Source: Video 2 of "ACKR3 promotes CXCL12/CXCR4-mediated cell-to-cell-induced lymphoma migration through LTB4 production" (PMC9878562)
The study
The authors use the human diffuse large B-cell lymphoma line VAL to ask how the atypical chemokine receptor ACKR3 affects migration towards the chemokine CXCL12. They compare wild-type cells (VAL-wt) with cells in which ACKR3 was deleted and CFP introduced (VAL-ko), alone or mixed.

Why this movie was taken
It belongs to the 3D time-lapse analysis of single-cell tracks in a 1:1 VAL-wt:VAL-ko mixture, embedded in collagen in a chemotaxis slide with CXCL12 added to one reservoir. Cyan cells should be the CFP+ VAL-ko; magenta cells are presumably VAL-wt (their label is not stated, nor is the white centre of the cyan cells). Cyan lines are computed tracks. Numbered red circles were added by the authors: 1 and 2 mark VAL-wt cells, 4 to 6 mark VAL-ko cells. Gradient direction in the frame is not stated. The printed clock runs from about 2 min to 4 h 26 min, apparently 2 min per frame. Scale bar 30 µm.

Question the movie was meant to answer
How, if at all, do the paths of VAL-ko cells relate to the positions of nearby VAL-wt cells over time?

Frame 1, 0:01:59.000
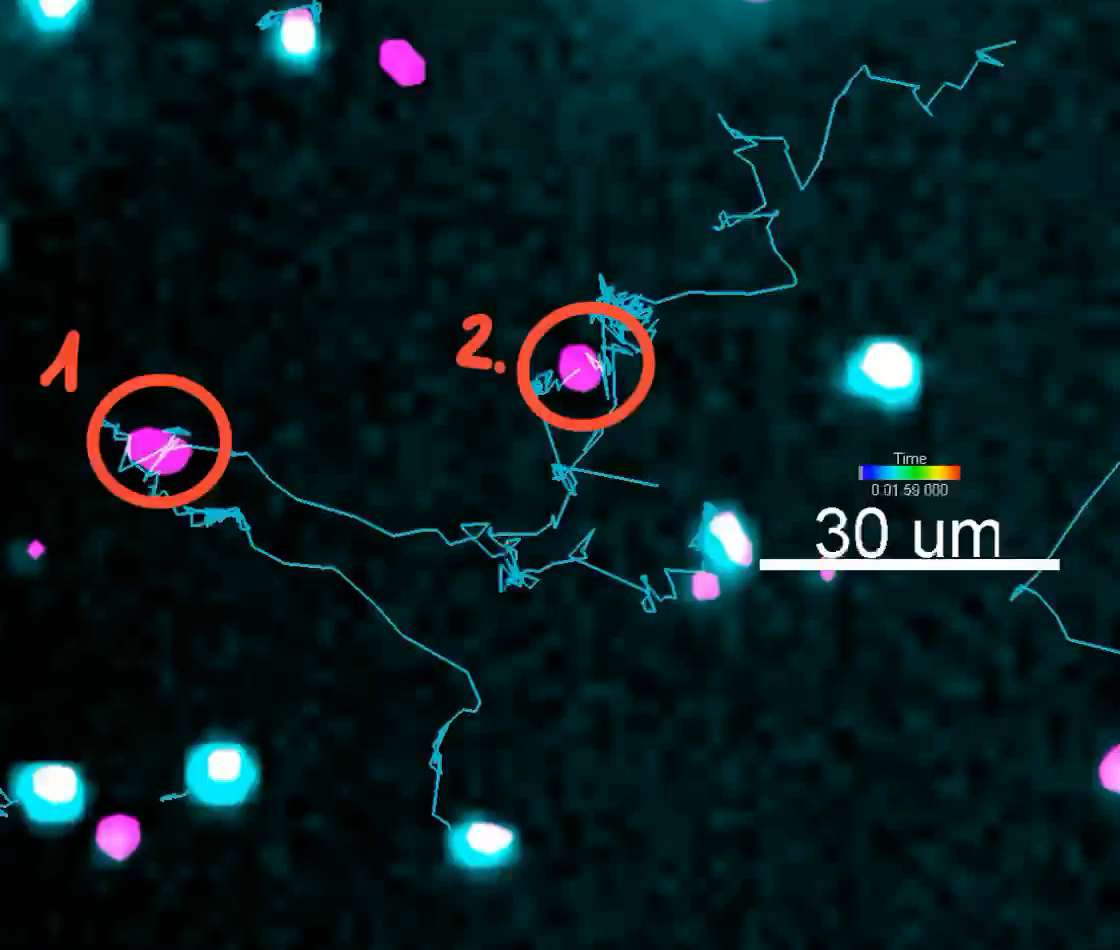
Two populations of human B-lymphoma cells share a collagen gel: wild-type VAL cells, which keep the ACKR3 gene, and CFP-positive VAL-ko cells, which lack it. In lymphocytes generally, CXCL12 activates CXCR4, whose Gi signalling polarises actin and drives amoeboid crawling through matrix pores. ACKR3 also binds CXCL12 but recruits arrestin and scavenges the chemokine, which in other tissues helps shape gradients. In earlier work on cultured VAL cells all carried CXCR4 but only about 15% showed ACKR3 at the surface (PMC5689594), so a given VAL-wt cell need not be scavenging. The mixture asks whether VAL-ko cells follow only the imposed CXCL12 gradient or also respond to VAL-wt neighbours, perhaps through altered local CXCL12, a secreted attractant or contact.

At about 2 min the cells are scattered and mostly rounded, and the marked VAL-wt cells 1 and 2 have no VAL-ko cell beside them. The nearest VAL-ko cells lie roughly 20 to 50 µm away, several cell diameters. The computed tracks are already drawn in full, so they preview later movement. One leads from a lower VAL-ko cell toward VAL-wt cell 1, and others converge near 1 and 2, with straight runs ending in dense tangles that suggest travel followed by lingering. VAL-ko cells apparently carry the second label too, in a core smaller than their CFP body, so VAL-wt cells are told apart by lacking CFP and may extend beyond what is seen. Whether the VAL-wt cells are still there when VAL-ko cells arrive, and whether attraction, the gradient or chance brings them, remains open.

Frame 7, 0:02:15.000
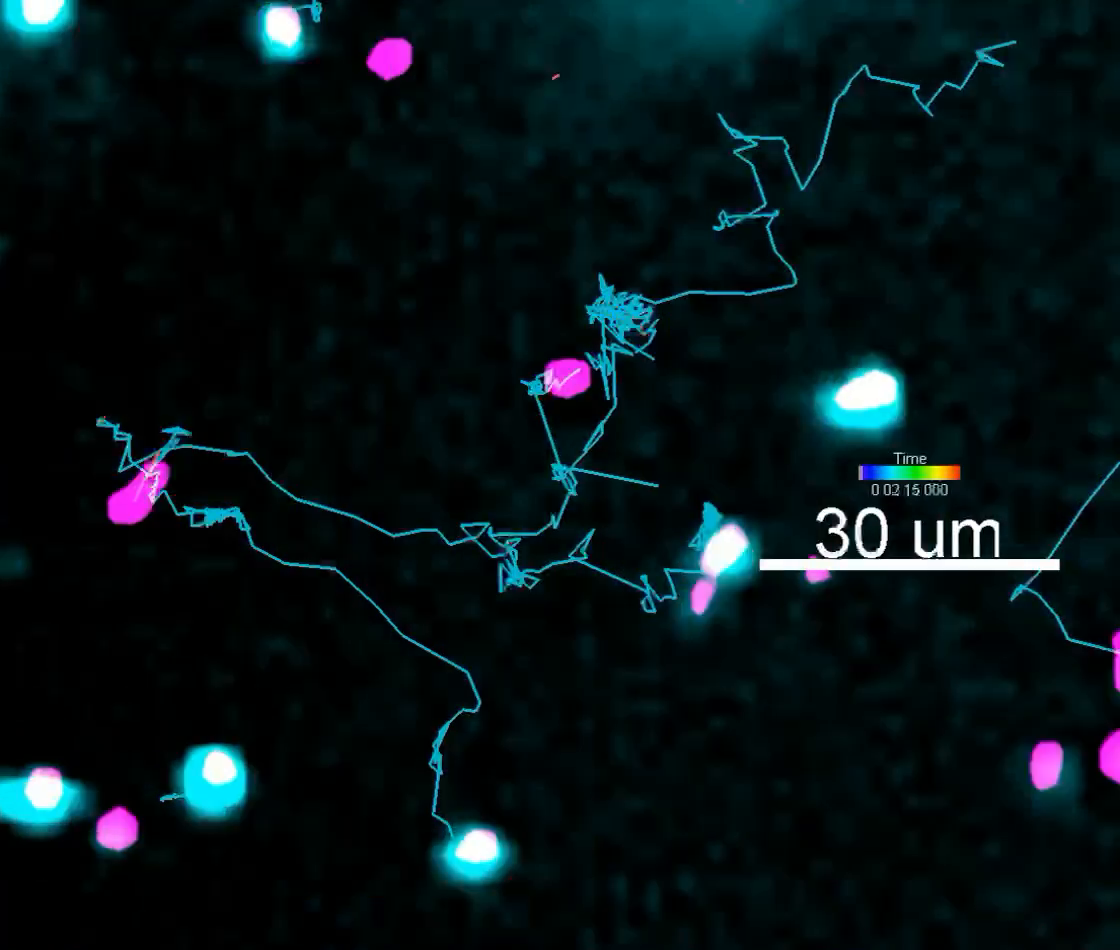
Both populations are motile, but no VAL-ko cell has yet closed in on a marked VAL-wt cell. VAL-wt cell 1 stretches from a compact oval into an elongated body and shifts about 5 µm, as expected for amoeboid crawling, in which actin and myosin push the cell through collagen pores. VAL-wt cell 2 moves only 1 to 2 µm. A VAL-ko cell with no marked neighbour also elongates and advances 3 to 4 µm, so cells lacking ACKR3 can still deform and move without VAL-wt contact.

Many cells of both types share a sideways shift of about 1 µm, which may be gel or stage drift and should not be read as chemotaxis.

The nearest VAL-ko cells to 1 and 2 are still about 50 and 23 µm away. Cell 1 has already left its starting position, so a later VAL-ko path through that spot need not mean the two cells met. The clock advances only 16 s, which conflicts with the stated 2 min step, so speeds are uncertain.

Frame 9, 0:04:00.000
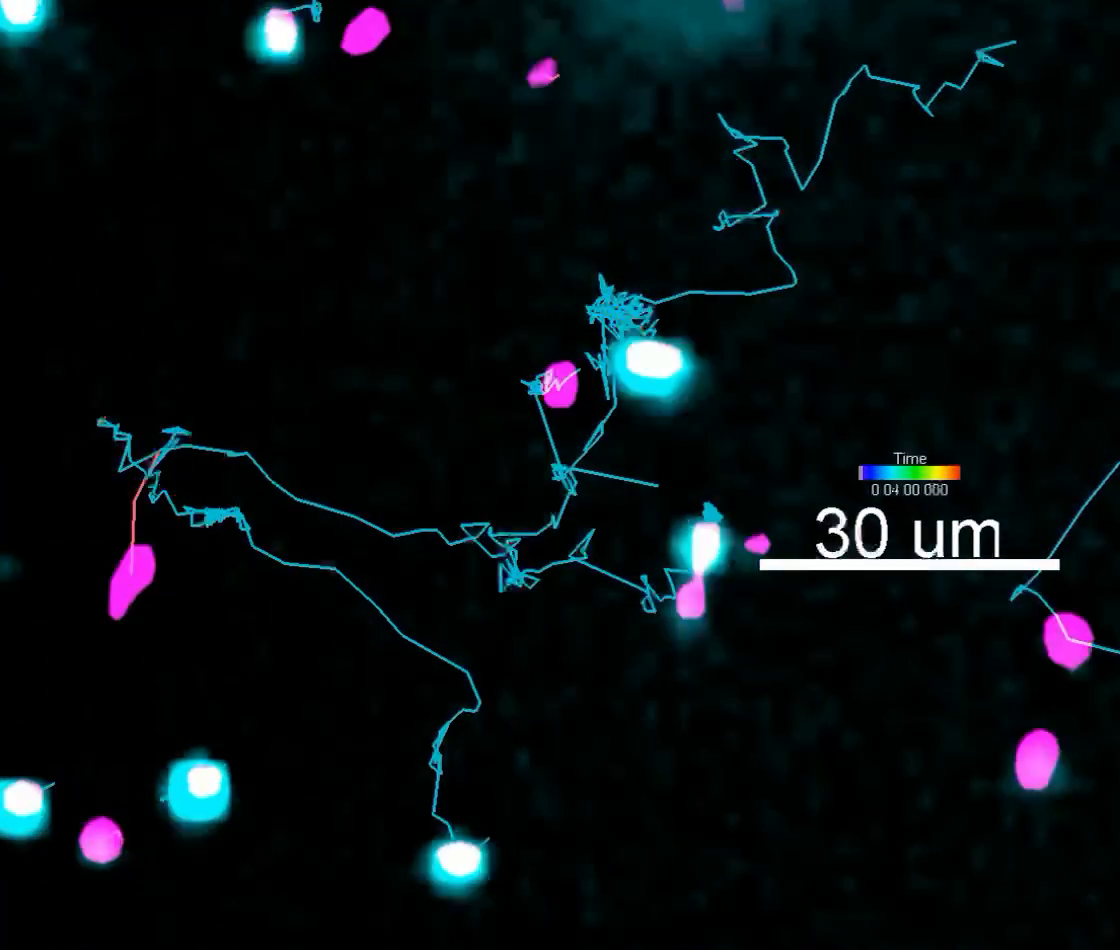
A VAL-ko cell has probably made the first close approach to a VAL-wt cell. The isolated VAL-ko cell that was about 30 µm from VAL-wt cell 2 is gone, and a VAL-ko cell of similar size now lies about 10 µm from cell 2, centre to centre, with a narrow gap between them. If it is the same cell, it covered about 21 µm in under 2 min, roughly 12 µm/min, which is fast but possible for amoeboid lymphocytes. No drawn track links the two positions, so a different cell could have entered the imaged depth.

Cell 2 barely moves, so the VAL-ko cell accounts for the closing distance. A local cue from cell 2 could explain that, but so could the imposed gradient or chance.

VAL-wt cell 1, still elongated, crawls another 9 µm away from where the VAL-ko tracks converge, so those tracks need not mark meetings with it. Smaller leftward shifts of 1–2 µm are shared by many cells and still look like drift.

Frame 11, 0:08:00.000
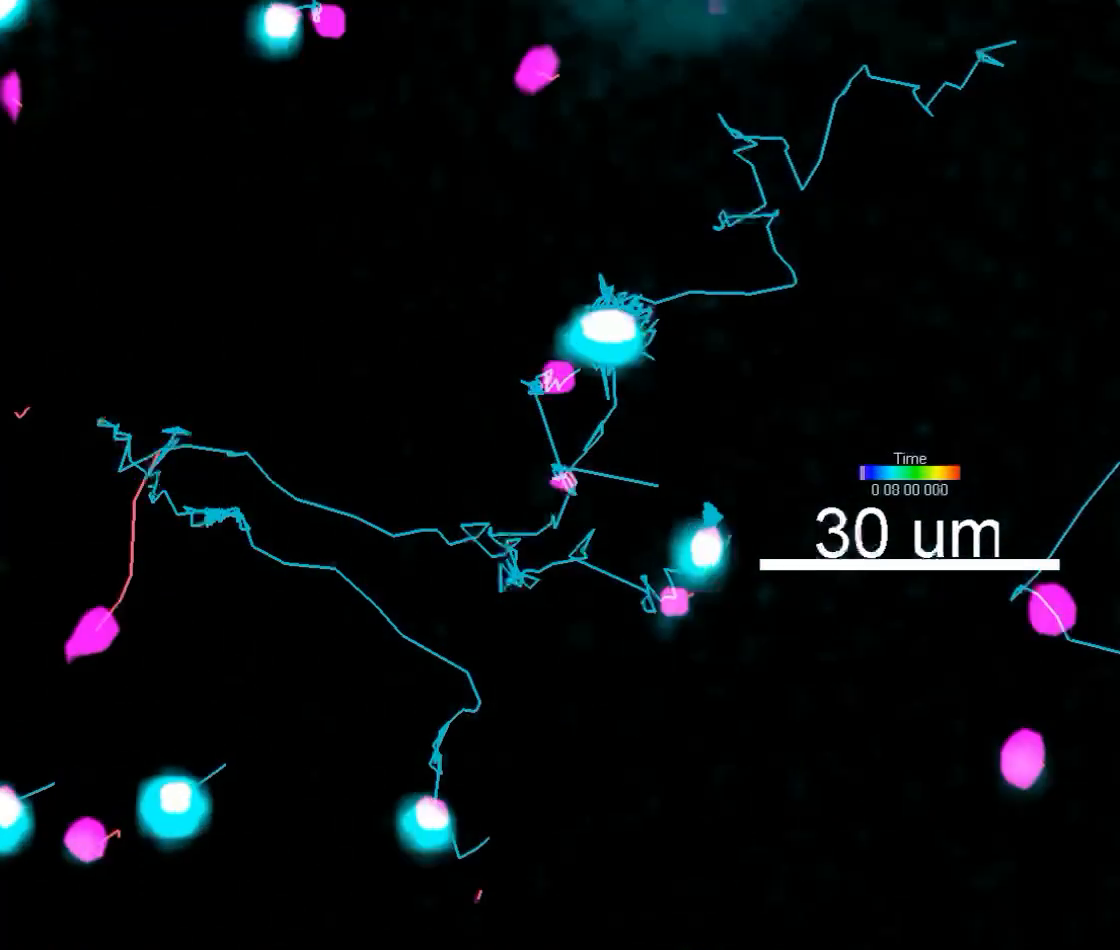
The VAL-ko cell near VAL-wt cell 2 slows as it reaches it. It advances about 5–6 µm, more slowly in the second half, and ends about 6–7 µm away, centre to centre, with their outlines touching in projection. It also sits on one of the dense track tangles, which may be the start of lingering. Adhesion or a local cue from cell 2 could hold it there, but so could a pause in the gel.

VAL-wt cell 1 crawls another 7 µm with a tapered body, leaving its trail behind. The lower tracked VAL-ko cell has begun its path toward cell 1's starting place, advancing about 5 µm but still roughly 38 µm from cell 1, so it could be following a remembered or residual cue, the gradient, or chance.

Several cells of both types move leftward by 1–3 µm, yet cell 2 and another VAL-ko cell hardly move. Uniform stage drift cannot explain such uneven shifts, but uneven settling of the gel could carry cells passively just as well as slow active migration could move them.

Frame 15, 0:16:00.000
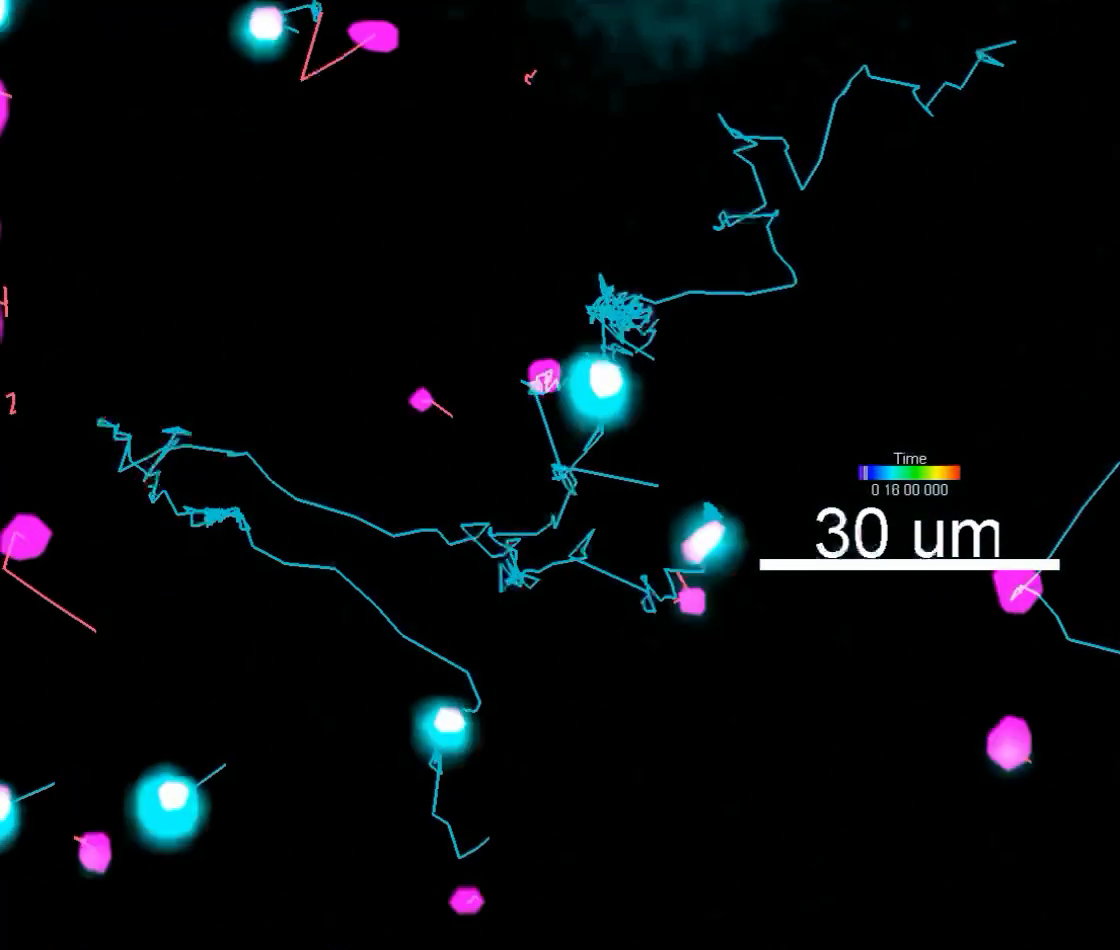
The VAL-ko cell beside VAL-wt cell 2 stays close while repositioning around it. It shuffles at the upper flank until about 14 min, then moves some 7 µm in the last 2 min to lie alongside cell 2, about 6 µm away centre to centre. Cell 2 shifts only about 1 µm. Adhesion or a short-range cue could produce such lingering, but touching outlines in projection do not prove contact. The cell has now left the track tangle, so my reading of that dense tangle as this stay needs a later return.

Proximity does not always lead to following. Another VAL-wt cell passes its VAL-ko neighbour and crawls off, widening their gap from about 5 to 11 µm, while the VAL-ko cell barely moves.

The lower VAL-ko cell advances about 10 µm in uneven steps, typical of amoeboid crawling. VAL-wt cell 1 turns and crawls about 12 µm away before slowing, so their separation grows from 38 to about 46 µm. This VAL-ko cell is not closing on cell 1 itself; a residual cue, the imposed gradient or chance remain possible.

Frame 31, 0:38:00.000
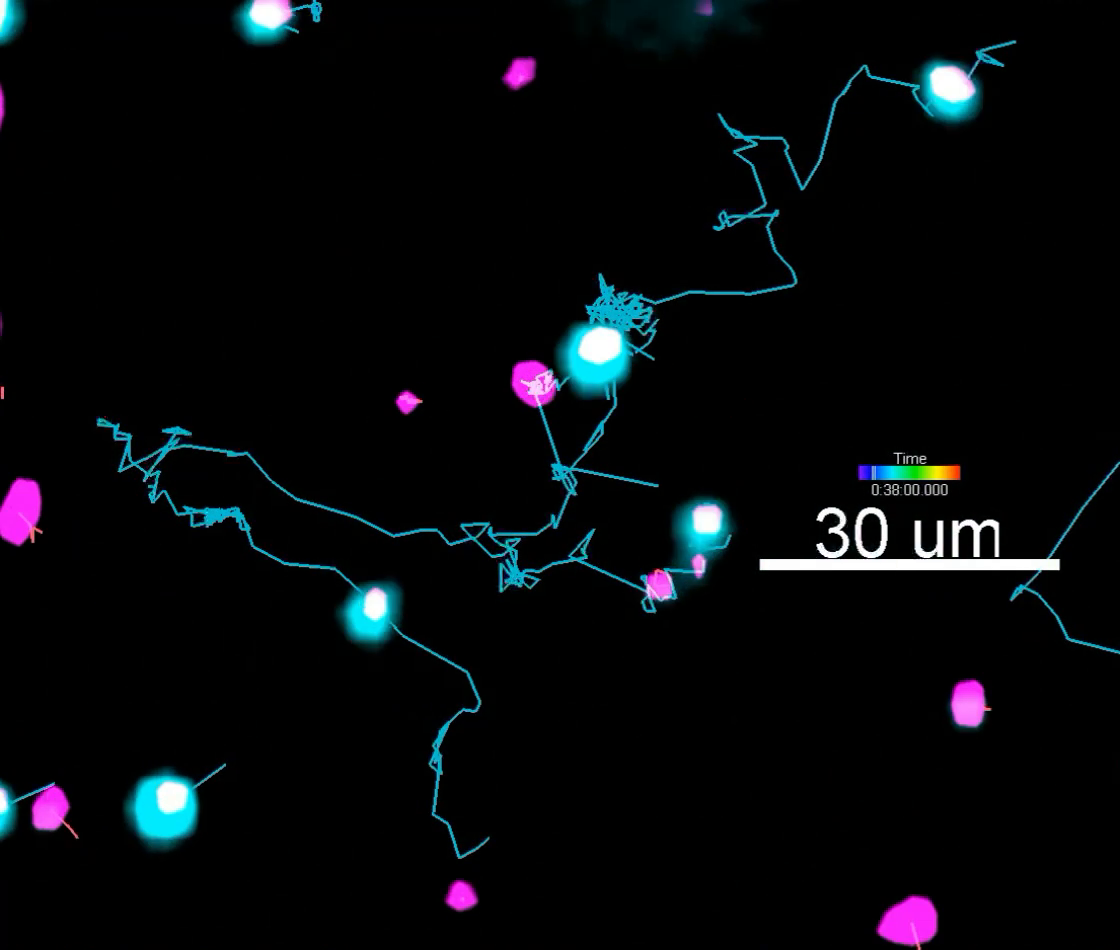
VAL-ko cell 4 switches from local shuffling to a directed run. After 16 min it slips back some 5 µm, then regains its ground by about 32 min; from 32 to 38 min it covers roughly 14 µm along its drawn track, about 2 µm/min. Amoeboid lymphocytes commonly alternate pauses with runs as actin polarity is lost and rebuilt. VAL-wt cell 1 stays within about 3 µm, so VAL-ko 4 now closes their gap from 46 to 37 µm, the first approach to cell 1 itself. Attraction fits, but so does the imposed gradient.

VAL-ko 5 remains about 5–8 µm from VAL-wt cell 2 despite shifting around it, consistent with short-range retention or adhesion; it is edging back toward the dense tangle.

VAL-ko 6 comes into view at 20 min, away from the field edge and so probably from another depth, and advances roughly 6–8 µm with no visible VAL-wt neighbour. Its track also leads into that tangle, so I should not have assigned the tangle to cell 5 alone: it may record a later stay by cell 6.

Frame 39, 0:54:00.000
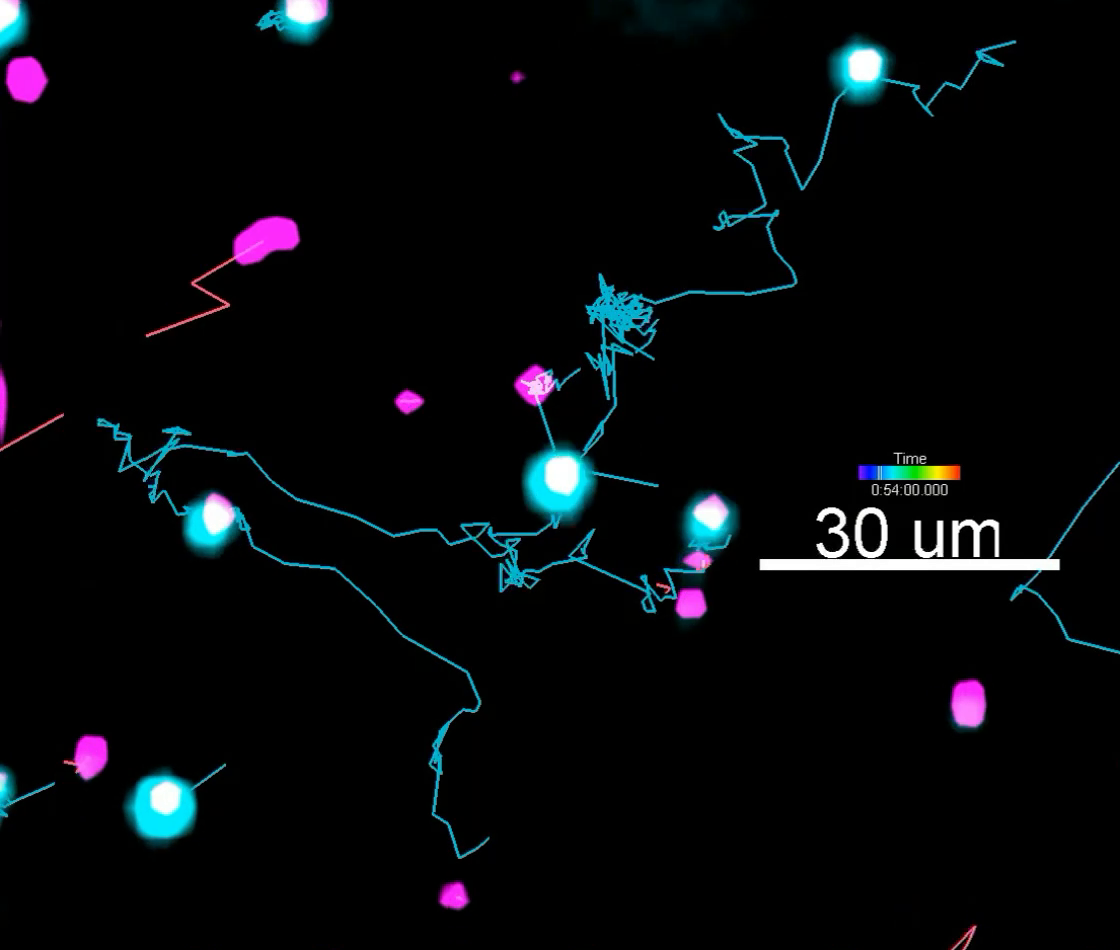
VAL-wt cell 1 probably switches into a fast run and passes VAL-ko 4 without being followed. It hardly moves until about 44 min, then the elongated body travels roughly 33 µm by 54 min, with one brief reversal. The steps of 8–12 µm in 2 min suit amoeboid crawling, but its drawn track breaks at about 46–48 min, so identity is inferred.

VAL-ko 4 runs about 17 µm until 46 min, then lingers on a small track knot. Their gap shrinks to about 20 µm, largely because both cells move, then widens to 29 µm. Attraction to cell 1's current position is therefore not supported here, although a residual cue or the imposed gradient could still guide VAL-ko 4.

VAL-ko 5 swings from the upper flank of VAL-wt cell 2 to below it, staying 7–11 µm away. A visible gap opens, so continuous adhesion is less likely than a short-range cue or a slow departure. It did not return to the dense tangle as I suggested; VAL-ko 6, now about 9 µm further along its path, could make it later.

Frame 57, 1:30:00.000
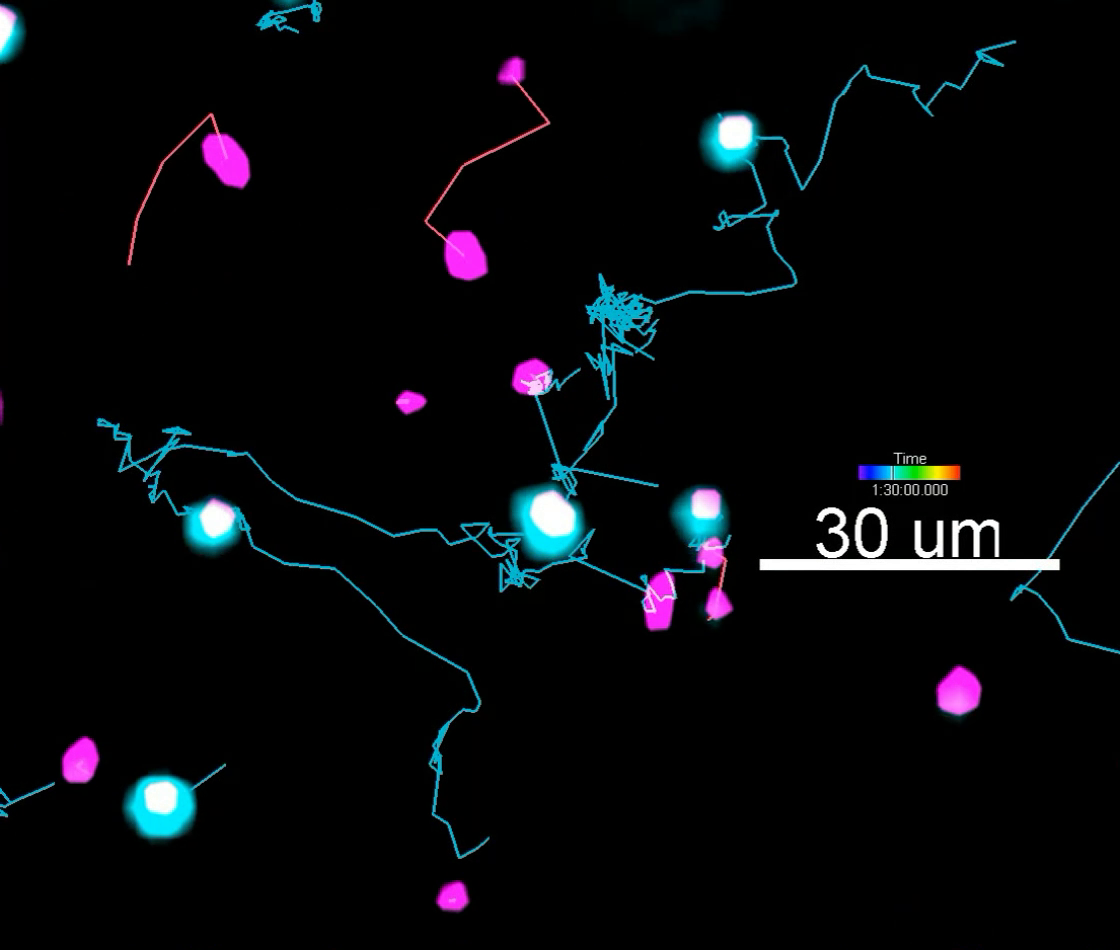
VAL-ko 5 leaves the side of VAL-wt cell 2, which weakens the case for stable adhesion. It stays about 9–12 µm away until about 1 h 24 min, then moves roughly 4–5 µm in the next 6 min, widening the gap to about 15 µm, while cell 2 barely shifts. Before this, a fast VAL-wt cell, probably the runner taken for VAL-wt cell 1, comes down past cell 2 between 1 h 08 and 1 h 16 min, passes within about 10 µm of VAL-ko 5 and runs on into the lower cluster. At 1 h 18 min its drawn tail jumps onto cell 2, and a spur of a VAL-ko track ends on this passing cell; the computed tracks therefore exchange identities here, and CFP is the safer guide. VAL-ko 5 sets off only minutes later, but not straight toward the cluster, so trailing the passing cell is possible while a spontaneous restart fits as well.

VAL-ko 6 runs about 11 µm between 1 h and 1 h 06 min, then turns. It comes within about 10 µm of another VAL-wt cell by 1 h 18 min, then slips back as that cell crawls off. Attraction may be transient, or the meeting incidental.

VAL-ko 4 stays put, so motile VAL-wt cells some 20–30 µm away do not necessarily recruit it.

